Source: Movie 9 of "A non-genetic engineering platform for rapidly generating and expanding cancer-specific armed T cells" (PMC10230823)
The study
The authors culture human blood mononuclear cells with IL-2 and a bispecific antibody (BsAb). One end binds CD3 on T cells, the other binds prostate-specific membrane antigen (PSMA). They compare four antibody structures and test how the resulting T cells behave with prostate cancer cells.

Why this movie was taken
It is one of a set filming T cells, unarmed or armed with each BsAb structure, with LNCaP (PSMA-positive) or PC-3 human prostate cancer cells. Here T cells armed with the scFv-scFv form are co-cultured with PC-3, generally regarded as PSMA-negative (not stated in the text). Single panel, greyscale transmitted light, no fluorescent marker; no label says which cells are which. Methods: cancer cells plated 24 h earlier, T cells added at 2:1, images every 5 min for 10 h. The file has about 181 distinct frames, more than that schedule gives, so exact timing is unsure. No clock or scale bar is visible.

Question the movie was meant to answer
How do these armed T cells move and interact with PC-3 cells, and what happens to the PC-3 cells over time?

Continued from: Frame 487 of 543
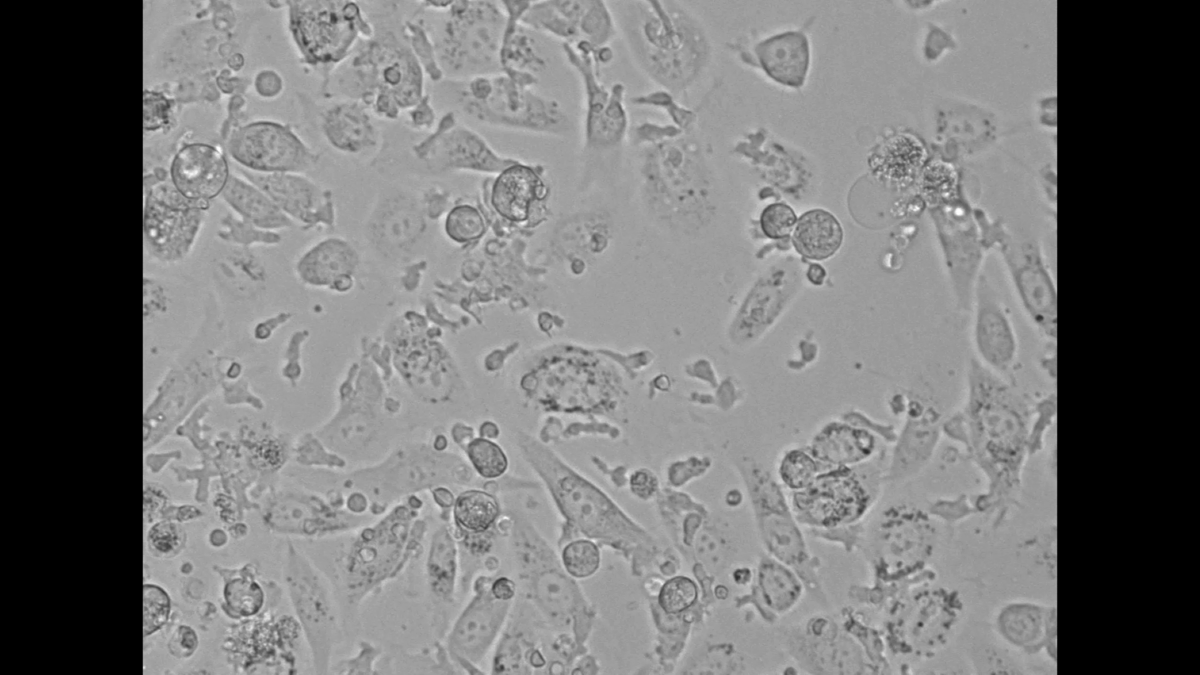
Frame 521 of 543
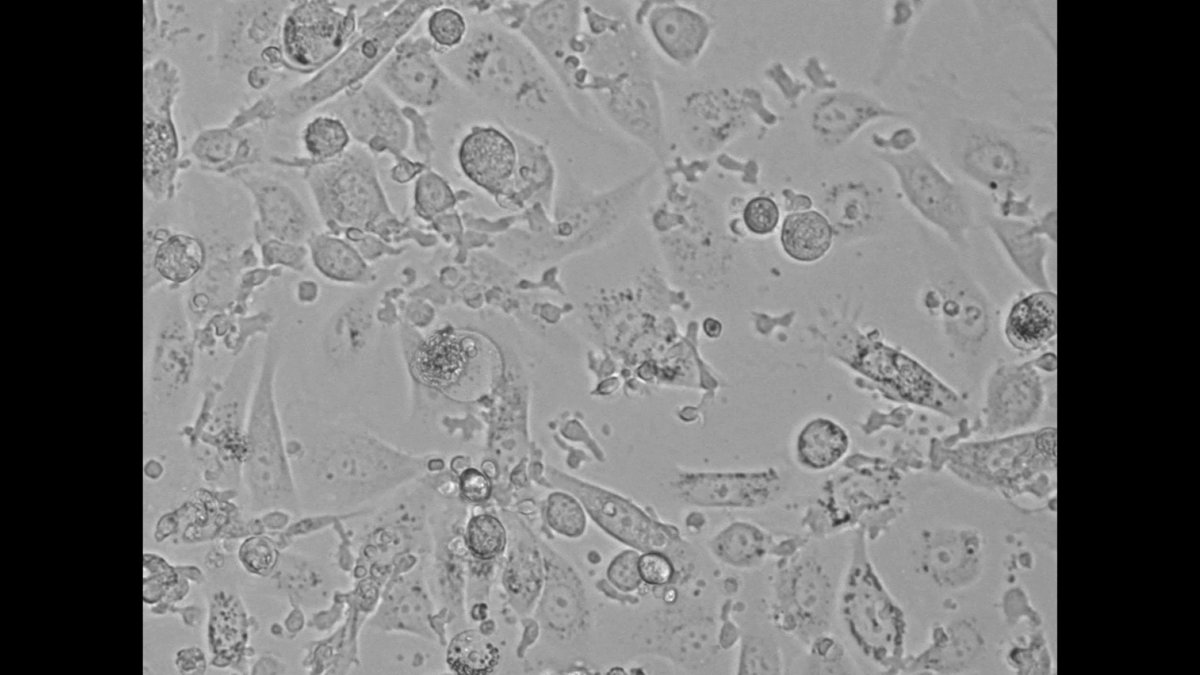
The PC-3 cells keep reversing their rounding and crawling past one another, so the tumour layer still behaves as living even this late. In the granular clump near the lower edge of the open ground, one contracted cell flattens to an oval, then leaves as a long granular spindle with a ragged trailing or leading fringe. A neighbour probably rounds into the lone sphere left behind. Near the top, an angular cell becomes a smooth sphere, then oval and angular again without dividing, fitting transient loss of adhesion.

The unequal sphere pair stays round while a spindle neighbour shortens, slips beneath it and appears to spread out on the far side with its nucleus visible. T cells shift around the pair without provoking blebbing, and a small gap opens only at the end.

Ballooned corpses appear and vanish between images, fitting drift; one dark body stays near the right-hand cells over the last two. The large central granular cell spreads angular edges under clustered T cells, so contact again brings no clear kill.

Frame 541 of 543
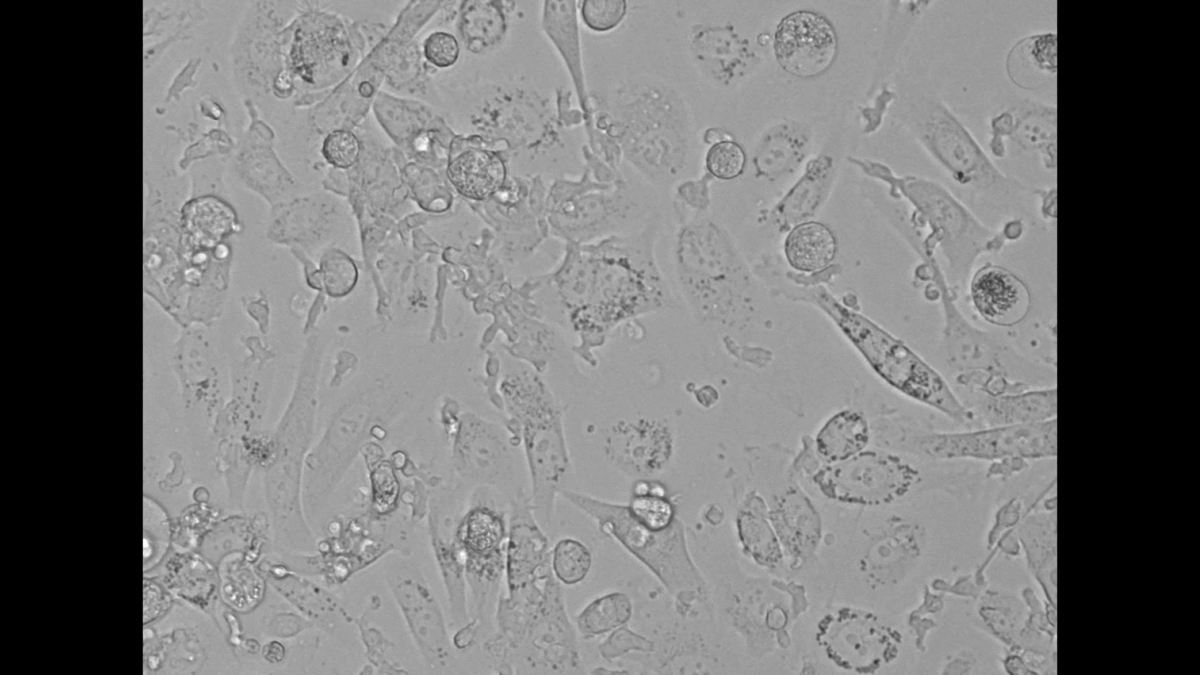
The PC-3 cells are still attached, mobile and mostly intact almost at the end, which again argues against broad killing by the armed T cells. The lone granular sphere flattens to an oval against its granular neighbour, briefly pushes out a short process and stays spread without dividing, so its rounding was a reversible loss of adhesion. The granular spindle withdraws its ragged fringe into a narrow tip and lengthens.

One dark granular body near them breaks down. Its thin rim widens over several images into a clear balloon, fitting osmotic swelling as a failing membrane admits water. It was already dark beforehand and small cells come close only later, so nothing shows a T cell began this. Another ballooned corpse shifts steadily across open cells, supporting drift.

The unequal spheres finally separate, unblebbed, although a T cell stays against the smaller one. A rounded cell on the opposite side becomes lumpy, but a focus change and overlying cells leave its fate uncertain. Without matched controls, BsAb-driven killing cannot be assigned.

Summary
Armed T cells carry BsAb on CD3 and search by crawling. A target that displays PSMA should cluster CD3 and trigger killing, but PC-3 is generally regarded as lacking it (PMC10706939). Times are frame numbers: each image is held for three frames, and 181 images at 5 min would span about 15 h, not the stated 10 h. Two companion movies hold about 121 images each, as 10 h would give.

Probable T cells first settle, reaching most round cells near frame 16, then polarise gradually; round ones fall from about 90 per field to about 20 by frame 151. They probe and cluster until the end. One PC-3 cell probably undergoes apoptosis between frames 1 and 71, and another blebs between 263 and 299. Granular bodies grow clear balloons between 389 and 397, 407 and 419, and 521 and 541, fitting membrane failure; many others are drifting corpses that already carry one.

Meanwhile, PC-3 cells repeatedly round and re-spread, and they divide from the start: clearly at 16–22, again at 64–73, twice in 263–299, and repeatedly from 299 to about 454. Corpses accumulate and drift, yet many spread, mobile PC-3 cells remain at frame 541.

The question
The movie answers partly. It shows clearly how the probable T cells move: most are round early, crawling spreads through the population by about 151, and they repeatedly touch, probe and leave PC-3 cells (139, 223, 521). It also shows mixed PC-3 fates: division, reversible rounding and scattered death, with many intact cells at 541. I saw no broad destruction, which fits weak antigen-driven killing.

It does not show whether T cells caused any death. Small cells touched PC-3 cells before the collapses in 1–71 and 263–299, but spontaneous death is equally possible. This movie alone, without matched counts for unarmed T cells, PC-3 alone, a PSMA-positive target or a viability dye, establishes neither BsAb-dependent killing nor its absence.

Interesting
First, PC-3 rounding is often reversible (139–263, 487–541) or precedes division, so scoring round cells as dead would overestimate killing. I am confident of this. Rounding on detachment can resemble mitotic rounding (PMC10165398). A chromatin label, a caspase reporter and a membrane-impermeant dye in the same cells would test it.

Second, granular bodies grow large clear balloons (389–397, 407–419, 521–541). Osmotic swelling after apoptosis is likely. Caspase-3-cleaved gasdermin E can cause such ballooning in other cells (PMC5216131), but secondary necrosis can also occur without it (PMC12697764), so the mechanism here is a guess. Confidence is moderate for membrane failure and low for mechanism. Annexin V with propidium iodide, caspase inhibition and gasdermin E knockout would separate these options.

Third, T cells polarise progressively and later gather around granular or dead material (235–299, 431–487), despite little sign of antigen engagement. Motility may persist from IL-2 and CD3 stimulation, and dying cells might attract or trap them. I am confident of the motility, less so of attraction. Tracking labelled armed and unarmed T cells near induced corpses, with and without chemokine-receptor blockade, would test both.

